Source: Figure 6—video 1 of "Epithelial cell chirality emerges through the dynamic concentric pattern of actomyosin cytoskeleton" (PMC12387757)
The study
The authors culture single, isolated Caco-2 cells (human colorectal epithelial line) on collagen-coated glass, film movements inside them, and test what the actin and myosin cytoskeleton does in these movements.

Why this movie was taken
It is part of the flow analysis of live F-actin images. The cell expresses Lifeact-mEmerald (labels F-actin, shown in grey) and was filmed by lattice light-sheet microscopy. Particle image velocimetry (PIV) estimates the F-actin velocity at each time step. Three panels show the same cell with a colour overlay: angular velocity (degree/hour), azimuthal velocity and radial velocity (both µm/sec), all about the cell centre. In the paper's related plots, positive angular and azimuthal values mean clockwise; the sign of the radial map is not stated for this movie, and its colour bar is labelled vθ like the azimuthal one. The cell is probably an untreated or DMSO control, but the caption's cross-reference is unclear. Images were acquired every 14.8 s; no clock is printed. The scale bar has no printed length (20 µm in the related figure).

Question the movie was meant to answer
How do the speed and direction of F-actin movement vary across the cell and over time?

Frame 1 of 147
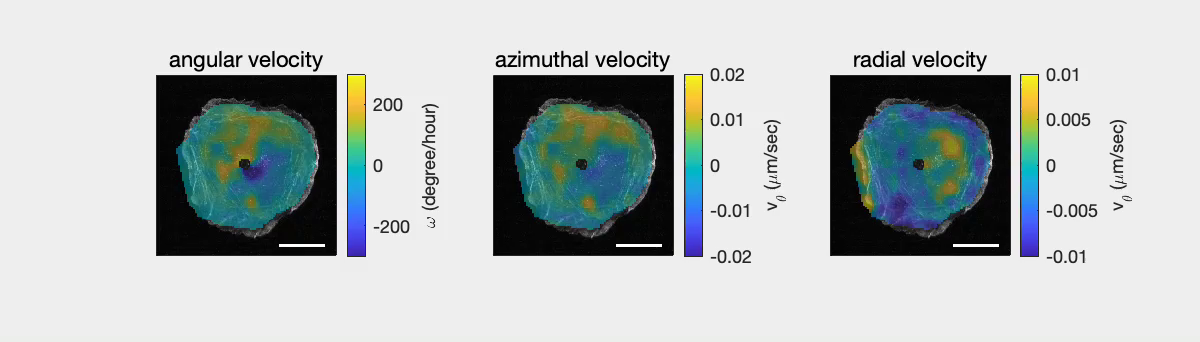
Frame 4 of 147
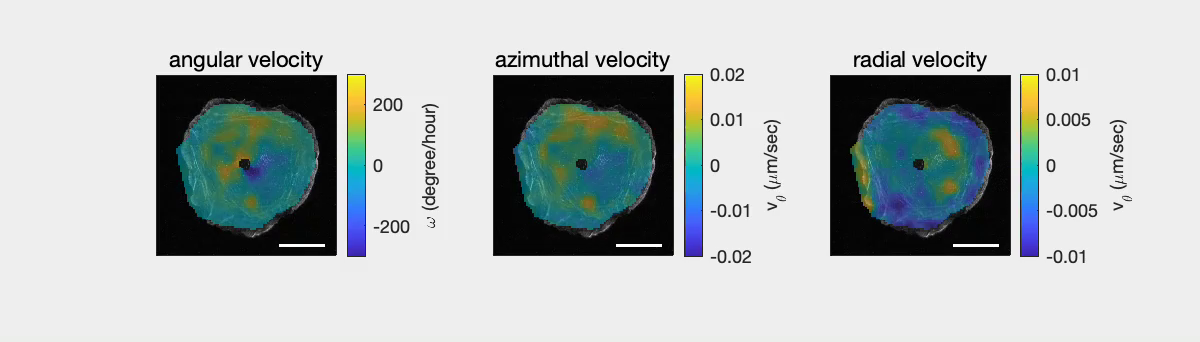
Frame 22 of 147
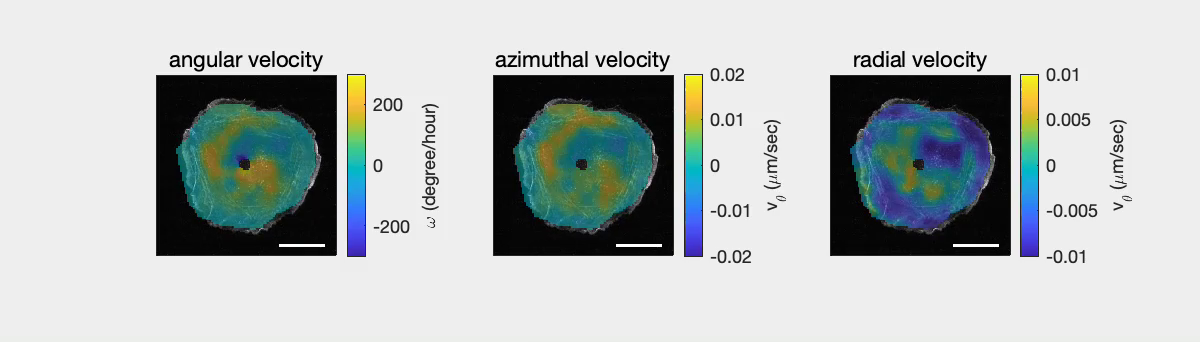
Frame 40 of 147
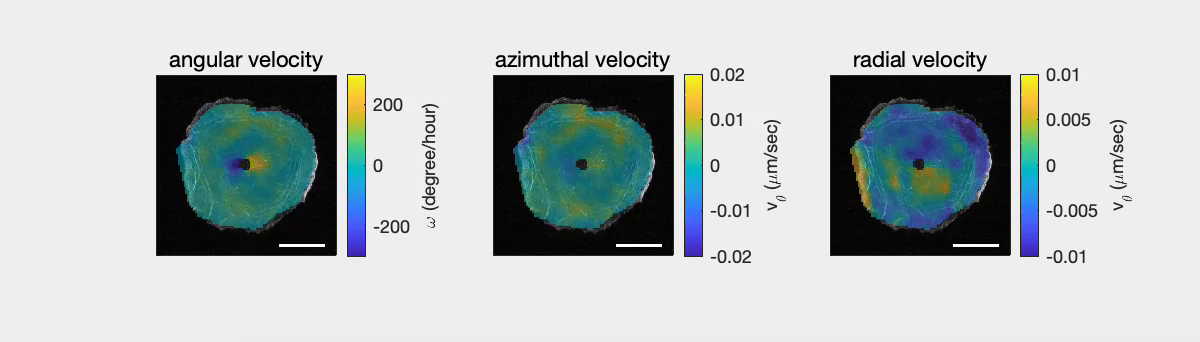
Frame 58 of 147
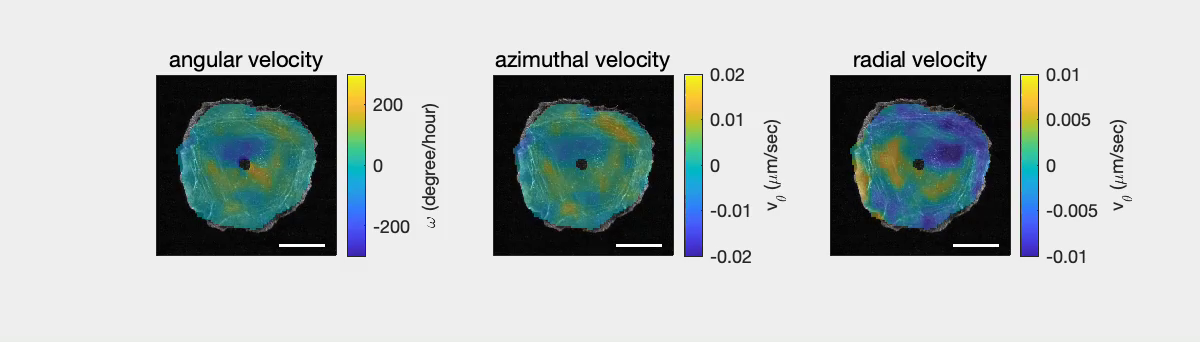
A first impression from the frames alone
The puncta-rich sector repeatedly reverses flow while nearby bundles barely move, as if a separate actin layer slides over the stress fibres. Seen: one interior sector gives some of the strongest radial values and keeps changing sign: outward (frames 1-9), strongly inward (13-29 and again 54-64), outward (100-121), then inward (136-139). The inward patch ends abruptly at the curved bundle (frames 17-22 and 58), and the long bundles stay nearly in place throughout. Established: Caco-2 cells can carry apical microvilli, which look like F-actin puncta from above. Inference: if the maps come from a projection through height, PIV may follow an apical punctate layer in the middle and basal bundles at the flanks. The wandering 'inner network' would then be an apical cortex sliding over an anchored basal one, and some of the apparent in-plane shear would be shear between heights. The straight patch edge could also come from the PIV windows.

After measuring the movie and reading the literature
Upper actin spots briefly drift outward, then back
In one sector of one gut cell filmed for 12 minutes, actin in the height-merged image drifts inward, briefly outward and inward again, while actin in the lowest micrometre of the same cell shows no such reversal.

The deciding measurement is missing: no plane above 1 µm is available, so the upper layer is inferred by exclusion, in one sector of one cell.

An isolated Caco-2 cell rotates its contents clockwise. The first reader saw one inner sector of the F-actin velocity map switch between inward and outward, and suggested that an upper actin layer slides over anchored cables.

The switching is there, but less often than described. The file holds 49 steps of 14.8 s, each shown three times. Decoded from colour, the sector is briefly outward, then inward without a break from step 4 to 32 in two surges, outward for ten steps, then inward: three sign changes and one complete outward episode. My own motion estimate agrees (r=0.83), also from grey decoded under other colours. Tracked spots move inward at 7.2±1.1 nm/s (n=9), outward at 7.7±1.6 (n=4) and inward at 5.3±1.3 (n=11). Tracks do not confirm the second inward surge. The flank moves inward at half the sector's speed at first, and never outward. The patch does not end abruptly at the bundle, and the brightest spots mainly creep inward. The maps look smoothed over about two steps, so the rhythm is not a measured period.

The height test is partly available, because Video 5 shows the same cell at 0, 0.5 and 1.0 µm. In this sector none of the three planes reverses, although mapped motion artificially added to them is recovered, least precisely for the outward phase at 1.0 µm. Planes also follow the map weakly in other inner sectors. The reversing texture therefore probably lies above 1 µm. That this is the dorsal cortex is inferred from the ezrin dome in fixed cells. Microvilli, cytoplasmic blobs, a rocking dome and active sliding were not told apart.

The core idea is already in the paper: ventral fibres hardly move while dorsal filaments and beads do, and the dorsal side twists against the ventral. The outward episode is not described in the passages I read, and the time averages in Fig 6 and its supplement hide it. I did not open Fig 7 supplement 2, which reuses those averages. The literature search read abstracts only.

The one other cell measured, drug-treated, showed no comparable reversal. This is a modest, unreplicated addition. The test is unsmoothed PIV on slabs above 1 µm in all four control cells: the explanation fails if those slabs stay still, and active sliding fails if dome height or tilt predicts the drift.

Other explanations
Probabilities overlap, because 2 and 3 are also consistent with a source above 1 µm.
1. Slow noise made by time smoothing, about 10%. For: autocorrelation and the 3 sign changes are what such a filter could give; only 4 tracks support the outward phase; one inward surge is not seen in tracks. Against: flow measured without that filter, and tracks, also reverse.
2. Rocking or bulging of the dome carrying dorsal spots sideways, about 30%, untested. For: translation explains on average 28% of the inner field and wanders in direction; the z=1.0 spot ring shifts a little. Against: in the outward episode (steps 33-42) translation explains only 1-33% of the field.
3. Actin blobs in the cytoplasm above 1 µm rather than at the surface, about 20%. The authors place 'blobs of actin' between ring and nucleus. Not separable without upper planes.
4. Basal filaments turning over in the sector, about 10%. For: branched filaments appear there at z=0.5 from about step 17. Against: their measured motion is nearly zero or inward in the outward window.
5. Stage drift or jitter, under 3%: the flank has no outward phase.

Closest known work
Nearest paper opened: PMC12387757 (the source). Same: dorsal actin moves over immobile ventral fibres; dorsal twisting. New here: only that, in one sector of one cell, the inner texture is not steady but has one outward episode between inward periods. 
Abstracts only, not opened: PMC6237597 (Caco-2 nuclear rotation and actomyosin; no layered reversal in the abstract); PMC7877910 (cortical actomyosin forming stress fibres beneath the nucleus; bears on rival 4); PMC6432717 (circular actin in confined epithelial cells; no height-resolved flow in the abstract). 
Yamanaka and Kondo 2015 (melanophore twisting) is cited by the source, but was not found or read.

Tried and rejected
Overlay colour leaking into the grey decode: not the cause. Smoothed noise as the only cause: disfavoured by tracks and independent flow, not excluded. Reversal in the low planes: sought at z=0, 0.5 and 1.0 with an injected-motion control, not found. Sharp shear at the bundle: not found. Whole-layer rigid translation as full cause: 28% of the field on average. Other inner sectors: agreement too weak to claim anything. Second cell (SMIFH2): no comparable reversal.

